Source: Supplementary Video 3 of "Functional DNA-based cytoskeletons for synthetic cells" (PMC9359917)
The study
The authors build filaments from DNA tiles, enclose them in cell-sized water-in-oil droplets as cytoskeleton mimics for synthetic cells, and compare them with a natural cytoskeletal protein, actin.

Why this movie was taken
It is the natural-protein comparison for the DNA filaments. There are no living cells. Surfactant-stabilized aqueous droplets in oil contain 10 µM actin purified from rabbit skeletal muscle, labelled with rhodamine-phalloidin (excitation 561 nm) and mixed with an ATP-containing actin polymerization buffer immediately before encapsulation. The fluorescence reports the labelled actin. Each frame is a colour-coded z-projection of confocal images: colour stands for depth (z position), not for different molecules; the colour-to-depth key is not given. Single panel, after an opening title card; the clock at top left is in minutes. The recording covers about 90 min (last frame 89 min); the interval between frames is not stated. Scale bar 20 µm.

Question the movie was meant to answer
Does the distribution or texture of actin fluorescence inside the droplets change over time and, if so, how and when?

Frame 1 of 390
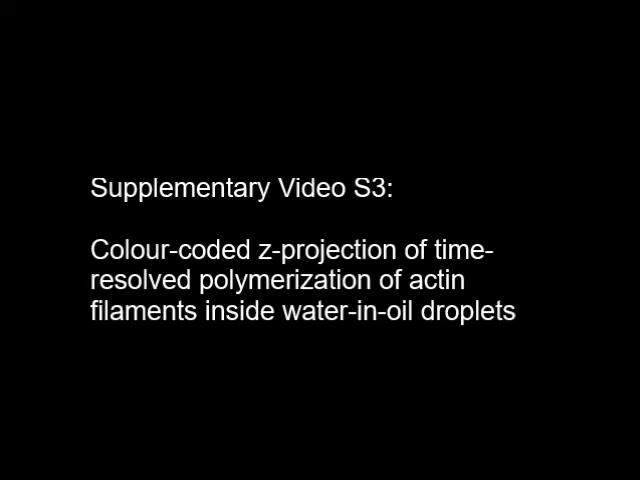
The system is purified rabbit muscle actin sealed in cell-sized aqueous droplets, each bounded by a surfactant layer against the oil, with no cell, membrane or regulatory protein listed in the mix. Actin monomers bind ATP; in other work, polymerization salts let them form unstable small nuclei, slowly, which then elongate quickly until free monomer falls to the critical concentration, roughly 0.1 µM at the barbed end. At 10 µM, most of the actin should therefore end up as filament. Rhodamine-phalloidin binds between subunits of filaments, stabilizes them and slows their disassembly, so the signal should favour polymer over monomer, although unbound dye also contributes some diffuse light. Single filaments are about 7 nm thick and would blur into a haze in a projection; visible strands would more likely be bundles.

The experiment asks whether actin fluorescence changes from uniform to textured, or moves toward the droplet boundary, and when, as a benchmark for the DNA filaments. Because buffer was added just before encapsulation, assembly may already be under way when recording begins. This frame is only the title card, which announces actin polymerization but shows no droplets, so the actin's starting state cannot yet be judged.

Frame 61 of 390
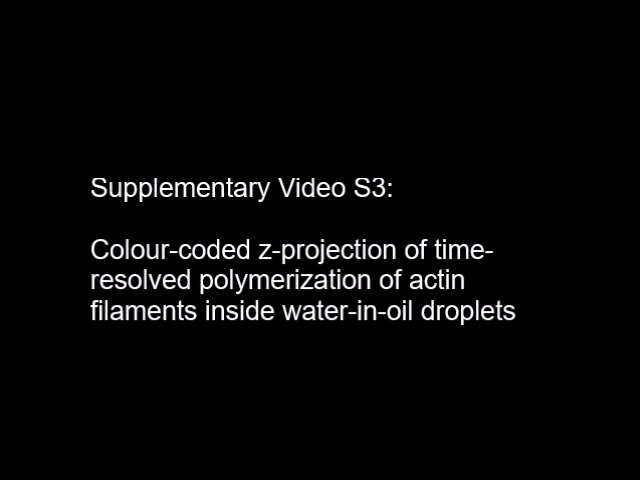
The actin has still not been shown: the title card runs unchanged through this interval, with no droplets and no clock, so nothing can be said yet about whether filaments have formed. These frames are not experimental time either, so they should not be counted as a lag phase before assembly.

The first droplet image will need careful reading. Uniform fluorescence there would not prove that the actin is still monomeric, because a dense mesh of single filaments, each far thinner than the microscope can resolve, would look equally smooth. Phalloidin also stabilizes small nuclei in other work, which shortens the lag, so much of the actin could have polymerized during encapsulation and mounting. Any texture that appears later would then probably report filaments gathering into bundles or a coarser network, rather than the start of polymerization itself.

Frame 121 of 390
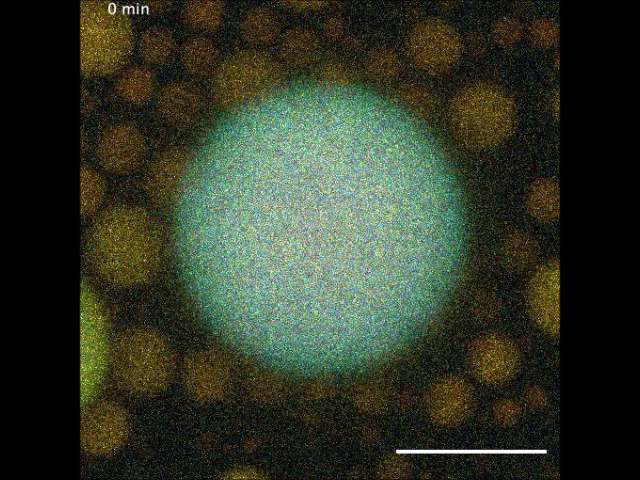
At 0 min the actin fills the droplets evenly, with no strands, clumps or rim visible. The large droplet, about 40 µm across, shows only pixel-scale grain, which is probably detector noise. Its signal falls off smoothly toward the edge, as expected for a uniformly filled sphere whose light path shortens there, so the actin shows no sign of gathering at the surfactant boundary. The much smaller neighbours, roughly 5 to 10 µm, look equally smooth; their different depth coding reflects where they sit and how shallow they are, not a different actin state.

This is the baseline, and it fits either monomers and short oligomers or a fine filament mesh already formed. In other work, fully polymerized actin at 10 µM has a mesh of about half a micrometre, close to the resolution limit, and its thermal motion would blur it further. What can be excluded is bundling on a scale large enough to resolve through this noise.

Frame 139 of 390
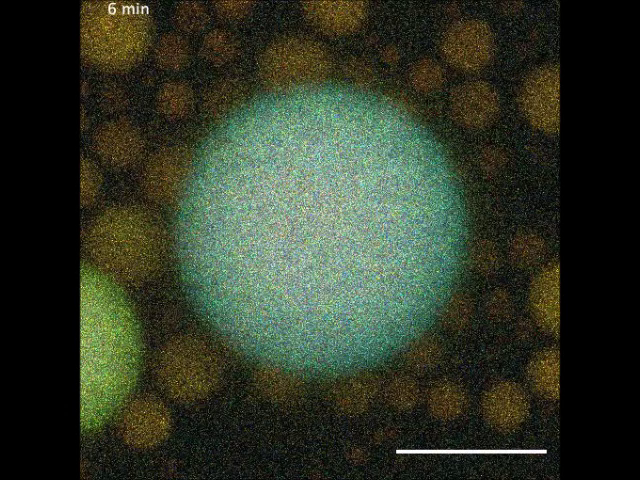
The actin stays evenly spread for the first 6 min, with no strands, clumps or boundary layer rising above the noise. A second large droplet, which drifts in mostly during the first 3 min, looks just as smooth, so the result is not peculiar to the central one. The small droplets shift around their large neighbour, probably carried by slow flow in the oil, and this movement says nothing about assembly. The central droplet keeps its diameter, so there is no sign of water loss concentrating its actin.

Much may still be happening below the resolution limit. In other work, 10 µM muscle actin polymerizes substantially within minutes, and phalloidin speeds this up, so filaments are probably already present or growing as a fine mesh. The mix has no listed crosslinker, crowding agent or myosin to gather them, so bundling could lag behind polymerization or need another drive. A delay in polymerization itself remains possible.

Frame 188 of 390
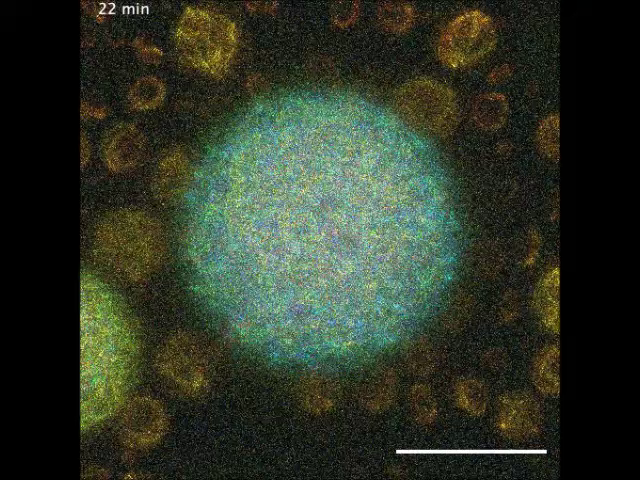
The actin reorganizes from an even fill into coarse structures, abruptly in each droplet but not in all at once. A droplet about 10 µm across shows bright strands at its rim first, at 12 min; small neighbours on that side still look even then and have gathered their actin into rings and arcs with dark centres at 13 to 14 min. The large droplets start to mottle at 13 to 14 min and have a ragged edge by 17. Small droplets on the opposite side of the central one change only at about 16 to 18 min, and a few droplets still look nearly smooth at 22 min.

Filaments are probably associating laterally into bundles. In other work, filaments stay nearly straight over about 8 to 17 µm (PMC4556452), so bundles longer than a small droplet's diameter would bend along its wall; bundled actin closes into a ring in chambers 5 µm wide (PMC4364982). Several outlines are narrow ovals, which fits belts seen obliquely better than complete shells. Late polymerization, which the title announces, is not excluded, because at 10 µM filaments elongate many micrometres per minute.

No listed ingredient explains the bundling; an unlisted crowder, divalent ions or surfactant attraction are possible. The central droplet's fluorescent outline narrows by about 3 to 5 per cent, so mild water loss or actin leaving the edge cannot be excluded.

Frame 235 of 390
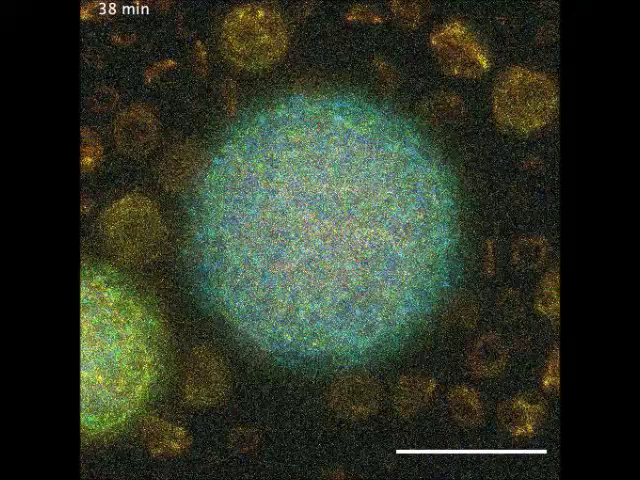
The actin bundles now mostly hold their organization rather than coarsen further: small droplets still carry rings and arcs, while mid-sized ones range from stranded to nearly smooth at 38 min. The actin in one droplet above the large one appears stretched at 27 min, ring-like at 30, a narrow bar by 32 to 35 and oblique at 38. Such reversals fit a persistent belt turning between face-on and edge-on views better than repeated assembly and collapse, and they strengthen the belt reading. Thermal tumbling of a droplet this size would take minutes, though oil flow or a belt sliding inside could also turn it.

Some small outlines look angular, probably because stiff bundles run as straight segments joined by tighter bends. In the large droplets, short strands and mottling persist, clearest near the edge, where less overlapping signal hides them. The central outline barely changes, so water loss is unlikely to be driving much here.

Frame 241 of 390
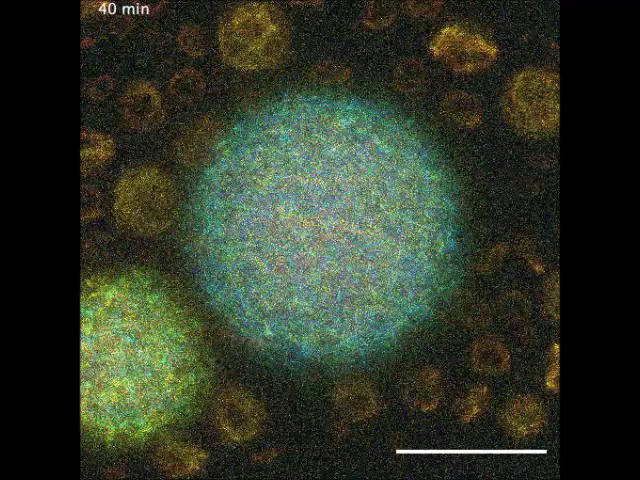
The actin belts appear to have settled into lasting structures that are turning rather than rebuilding. Toward the lower right of the large droplet, one small droplet's actin goes from ring to narrow bar to ring between 38 and 40 min, while its neighbour goes from ring to oblique bar. Several narrow bars above the large droplet also seem to open into rings, although drift makes their identities less certain. Disassembly and reassembly would be unlikely to restore the same ring so quickly, especially with phalloidin stabilizing the filaments. Thermal rotation of a droplet about 5 µm across could take around a minute in a thin oil, and flow could speed it up.

The actin in a droplet beside the lower large one looks nearly even at 38 min and shows a dark centre by 40. The same droplet already had a bright rim around a dark centre at 35 to 37 min, so this is most simply a belt turning back into view rather than a new one forming. Apparent smoothness at one moment therefore does not prove bundling is absent, which also applies to the mid-sized droplet left of the central one that still looks nearly even. The large droplets keep their fine mottling without obvious coarsening.

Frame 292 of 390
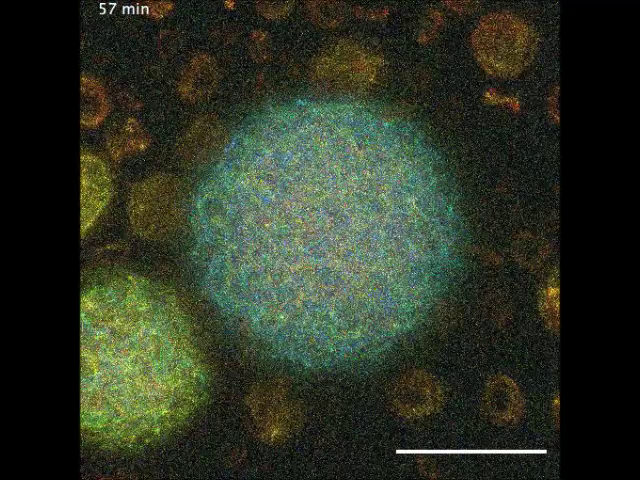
The actin keeps its bundled organization between 40 and 57 min, and most change in the small droplets still looks like reorientation. In the droplet at the upper right, the actin is a ring with a dark centre at 44 min, a bright, straight-edged band at 45 to 47, a ring again at 50 to 53, a box-like shape at 55 and a nearly even disc at 57. This back and forth fits a broad belt or shallow cup turning, since a thin hoop would not give an even disc. Flips within a minute are faster than thermal tumbling of a droplet this size, which should take several minutes, so oil flow probably helps. Narrow and angular shapes persist elsewhere, including a three-cornered one near the left side, probably stiff bundles bent sharply by confinement.

The droplet in which bright strands first appeared loses its strand contrast from about 48 min as it slides alongside the central droplet. Scattered or out-of-focus light from that large neighbour may hide its bundles. The mid-sized droplet left of the central one, now also beside it, looks nearly smooth as well. Its actin had mottled faintly between 18 and 35 min, so a permanently fine mesh is not established.

In the lower large droplet, curved strands become clearer along the edge by 54 to 57 min, from better focus or alignment with the wall. The central droplet's mottling and width barely change.

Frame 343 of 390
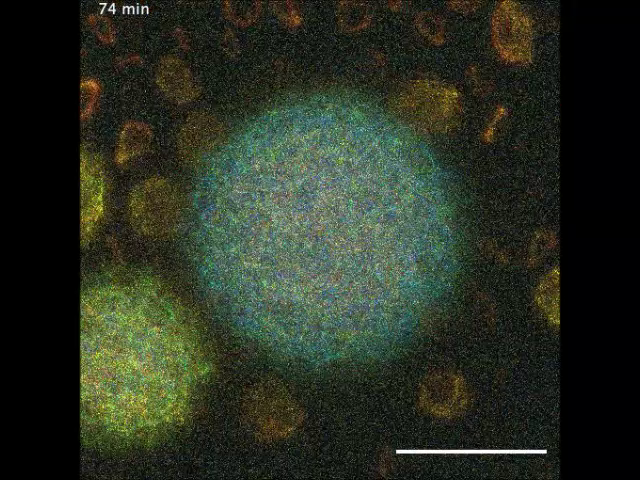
The bundled actin in the small droplets persists as stable belts that keep turning, with no sign of disassembly. In one droplet to the upper right of the central one, the actin appears as a bar at 66 min and a ring at 67, remains a clear circular ring at 71 and, if followed correctly, is a bright bar at 74. The bar is about as long as the ring is wide, roughly 5 µm, and brighter, as expected when a flat hoop turns edge-on and its fluorescence stacks along the line of sight.

In the larger droplet at the far upper right, the even disc regains a ring-like rim by 64 to 65 min and looks narrow and angular by 72 to 74. This return argues that the disc was one view of the same bundled network, not loosened bundles. The droplet left of centre, still beside the central one, remains nearly smooth and shows no clear strands.

The large droplets retain fine mottling and a few curved edge strands. The central droplet has dimmed steadily, by roughly 30 per cent since 0 min, probably from photobleaching, although focus drift could add to it. The lower one's edge strands look less distinct by 74 min, though one small outward bulge of actin persists there, so steady bundle growth is not evident.

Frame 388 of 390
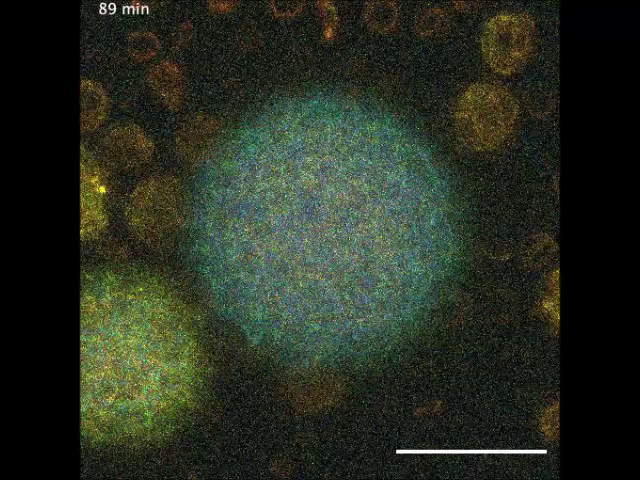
The actin bundles persist to the end of the recording, and most apparent shape changes still look like turning. The bar to the upper right of the large droplet opens into a narrow ring at 76 min, as my edge-on belt reading predicted; if followed correctly, it is a bar again at 81.

The mid-sized droplet beside it is the one in which bright strands first appeared at 12 min and which turned hazy while alongside the large droplet. As it moves clear, its actin shows distinct strands again at about 80 to 87 min, in lopsided outlines with a bright edge, then appears as a fairly even, round disc about 9 µm across at 89 min. Its haze was therefore probably partly a viewing effect, and its bundles survived it. A flattened network turning face-on would explain the last change, though loosening is possible. Surface tension should keep the droplet itself spherical, so the angular outlines probably belong to the actin inside.

The lower large droplet's edge strands are clearer at 76 min and fade again, so their visibility probably varies with focus or orientation. The droplet left of centre, still beside the large one, looks nearly smooth, but fine structure there may be hidden in the same way. Overall, actin reorganizes visibly from about 12 to 22 min, then holds a lasting, uneven bundled state; the onset of polymerization itself remains unresolved.

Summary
Purified muscle actin, sealed in surfactant-bounded droplets, polymerizes using ATP and salts, while rhodamine-phalloidin labels and stabilizes the filaments. At 0 min the actin fills every droplet evenly, and it stays even through about 11 min. From other work, filaments are probably already forming then, as a mesh too fine to resolve. At 12 min bright strands appear at the rim of a droplet about 10 µm across, then rings and arcs appear in small neighbours at 13 to 14 min. The large droplets mottle from 13 to 14 min, and small droplets on the opposite side change at 16 to 18 min. By 22 min most droplets have changed. Filaments have probably associated into bundles, and in small droplets the stiff bundles appear to bend along the wall into belts. From about 25 to 89 min this organization lasts. Rings become bars and back within minutes, most simply because belts turn between face-on and edge-on. The central droplet dims steadily from the start, by about a third overall, probably from photobleaching. No clear disassembly or general coarsening follows.

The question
Yes, the actin's distribution and texture change. It is even at 0 min (frame 121) and 6 min (frame 139), becomes visibly structured between 12 and 14 min, and is widely reorganized by 22 min (frame 188). Rings, bars and mottling are established at 38 min (frame 235) and persist at 57 and 89 min (frames 292 and 388). The central droplet's texture rises above noise from 13 to 14 min and has levelled off by about 25 min. The change is uneven: one droplet left of the large one mottles only faintly. The movie answers when resolvable texture appears clearly, but how it forms only partly. Noise, projection and tumbling obscure individual strands, and the start of polymerization cannot be seen.

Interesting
First, actin architecture seems to depend on droplet size: rings in small droplets, mottling in large ones. Confinement may bend bundles where they exceed the diameter; in flat chambers, bundled actin likewise closes into a ring at 5 µm width and forms networks in larger ones (PMC4364982). I am moderately sure, because projection hides structure in large droplets. Single optical sections across a graded range of sizes would test it.

Second, actin bundles without a listed crosslinker, minutes after mixing. Unlisted crowders, divalent ions or surfactant attraction could be responsible. Bulk actin near this concentration needed about 27 mM magnesium, but supported filaments bundled slowly at 5 to 12 mM (PMC4556452). Mild water loss is possible because the central outline narrows early by several per cent. The texture is clear, its cause a guess. Varying each ingredient, alongside an inert volume dye and a bulk pyrene-actin assay, would separate bundling from polymerization and shrinkage.

Third, each small droplet can switch within a minute or two, but droplets differ in onset by several minutes. Chance nucleation of bundles, unequal contents or a local difference in the oil could cause this; the staggered timing is fairly certain, the cause unknown. Apparent smoothness is a weaker clue: one bundled droplet lost its strand contrast while alongside the large droplet and regained it on moving clear. Measuring actin per droplet and onset times across many well-separated droplets would help distinguish these.

